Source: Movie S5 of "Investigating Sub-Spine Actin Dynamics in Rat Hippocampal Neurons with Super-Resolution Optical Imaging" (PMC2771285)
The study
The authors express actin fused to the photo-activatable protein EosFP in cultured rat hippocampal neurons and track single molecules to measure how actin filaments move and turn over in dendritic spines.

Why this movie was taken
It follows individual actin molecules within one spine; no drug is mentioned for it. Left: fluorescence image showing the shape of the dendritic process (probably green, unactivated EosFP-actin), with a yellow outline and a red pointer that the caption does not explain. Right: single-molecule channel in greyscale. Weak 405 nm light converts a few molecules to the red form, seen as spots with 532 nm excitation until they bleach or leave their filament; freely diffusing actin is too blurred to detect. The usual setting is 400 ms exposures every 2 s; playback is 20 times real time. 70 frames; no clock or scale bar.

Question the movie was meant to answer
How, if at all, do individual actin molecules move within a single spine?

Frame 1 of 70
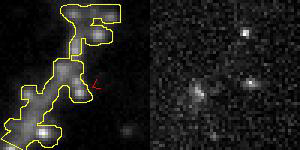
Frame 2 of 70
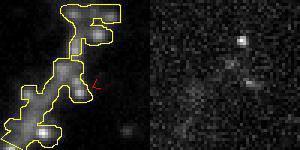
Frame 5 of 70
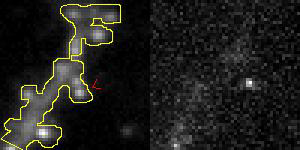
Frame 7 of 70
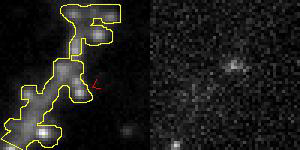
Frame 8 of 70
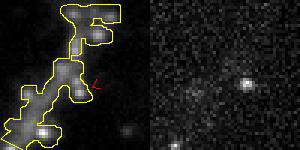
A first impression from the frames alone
Outer actin signal creeps and steps across the head toward its centre, then stops for about a minute. The outer signal shifts about two camera pixels from the free edge toward the bright centre of the head. Roughly half of this accumulates gradually by about frame 17, and a further step follows at frames 22-23. It then stays nearly fixed, and signals elsewhere do not share the displacement. The signal also changes character: before frame 22 it often dims or broadens, and from frame 24 it is mostly compact and steady. Subunits in treadmilling filaments stay put unless the filament itself moves, so gradual inward motion followed by arrest could mean that a filament was pulled or pushed from the membrane and then captured in a crosslinked core. This is a guess. Successive conversions closer to the centre could give the same average path.

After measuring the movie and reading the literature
Actin spot shifts inward, then holds still
In one spine in one movie, a glowing actin spot shifts about two camera pixels sideways over about 50 seconds and then stays put for at least half a minute, but the pixels cannot tell one moving filament from several actin molecules lighting up one after another.

Dendritic spines are packed with short actin filaments. A few actin molecules are switched to red and followed as spots, and a moving spot is read as a moving filament. Was the outer spot in the pointed-out spine carried across the head and then caught? This is one event in one spine, and no second untreated spine could be checked: the deposited Movie S3 shows a lamellipodium.

The displacement is real. Mean x is 32.8, 32.0, 31.6 and then 30.8 px, with y nearly constant. The spot rests at 30.87 +/- 0.17 px in frames 26-41. Background moves only -0.2 +/- 0.2 px. In jasplakinolide-treated cells 0 of 60 long tracks move as far, whereas 70 of 75 lamellipodial tracks do.

How it moved is undecided. The spot is dark at frame 7, returns 0.8 px further in, and jumps 1.2 px after frame 22. Slopes inside finer segments are not different from zero, but those breaks were chosen from the data; frames 1-7 and 8-22 each show a slope at p=0.02. Steps and drift-plus-step fit equally well, and simulation shows that this track cannot separate them.

I first thought the stretched spot before frame 23 was two overlapping fixed molecules. A direct test went against this. In frames 8-22 one stretched spot fits better than two fixed sites, and simulated two-site data would have shown the opposite by a wide margin. Flux is also unchanged. Stretching is not specific to motion, since 45 of 209 stabilised control tracks show it.

What remains is a relay of successive molecules (about 45%), one filament that slid or wobbled and then rested (about 30%), or motion followed by replacement (about 22%). The relay leads because of the dark frame, the jump and lifetime: one molecule lasting 41 frames has a chance of about 4% using Methods, but 19% using the constant printed in Fig S2C, and the movie was picked for display.

Pulling from the membrane and capture in a crosslinked core is untested. After channel matching the spot does not start at the outline and travels mostly across the spine axis, and it moves again in frames 41-59.

The source paper reports moving and stationary molecules and captions this movie as two molecules moving in opposite directions, which matches later frames. It does not describe this shift and rest. False joining of neighbouring molecules is a known hazard.

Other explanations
1. One molecule on one filament that slides or wobbles and then rests, about 30% (raised after). For: frames 8-22 fit one stretched source; flux equal; drift-plus-step ties. Against: dark frame 7, the 1.2 px jump, lifetime of 4-19% depending on the bleaching constant.
2. Mixed, about 22%: a moving or wobbling filament in part of frames 1-22, replaced at 23 by a stationary molecule. For: slopes p=0.02 in 1-7 and 8-22, stretching ends at 23. Against: slopes vanish with finer breaks or without frame 1.
3. Two fixed molecules overlapping in frames 8-22: rejected at these site positions.
4. Pull from the membrane and capture in a crosslinked core: under 5%, a subset of 1 and 2. No membrane, crosslinker or motor marker; not starting at the outline; later motion. Not testable here.
5. Stage drift: under 2%. Movement of this head alone, about 2%: green image is a still, so untested.

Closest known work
PMC2771285 (source, opened) is nearest: same movie, with moving and stationary molecules in spines. Left over: one possible switch between the two within one apparent track, unproven.
PMC3520911 (opened, passages): separate molecules can be falsely grouped as one when activation is as likely as blink return; same ambiguity, FtsZ-mEos2 in bacteria.
PMC7536177 (opened, passages): mEos3.2 blinks over seconds, so one dark frame does not prove replacement; different variant and setting.
PMC3343014 (opened, passages): localisation error creates apparent motion; no such track in what I read.
PMC3022016 (opened, keyword passages): spine actin super-resolution; only reference-list passages were returned.
PMC5539652 and PMC8553091 (search openings only): single-molecule actin speckles; lamellipodial clutch model.
Frost 2010 (Neuron) is cited by these but was not found in the open collection.

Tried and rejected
- Stage drift: rejected, control shift recovered.
- Duplicate adjacent frames: none.
- One site or one straight line: poor (chi-square 1021 and 285, against 124 for line plus plateau).
- Flux change as a sign of a new molecule: none; peaks reach 255, so amplitudes are partly clipped.
- Three sites: BIC worse than two.
- Two overlapping fixed sites: my own earlier favoured support, rejected for frames 8-22 and beaten over all frames by a stretched single spot (23297 against 23331).
- Steps against drift: undecided.
- Stretching as proof of motion: not specific (45 of 209 control tracks).
- S3 as a spine comparison: deposited file is the lamellipodium.

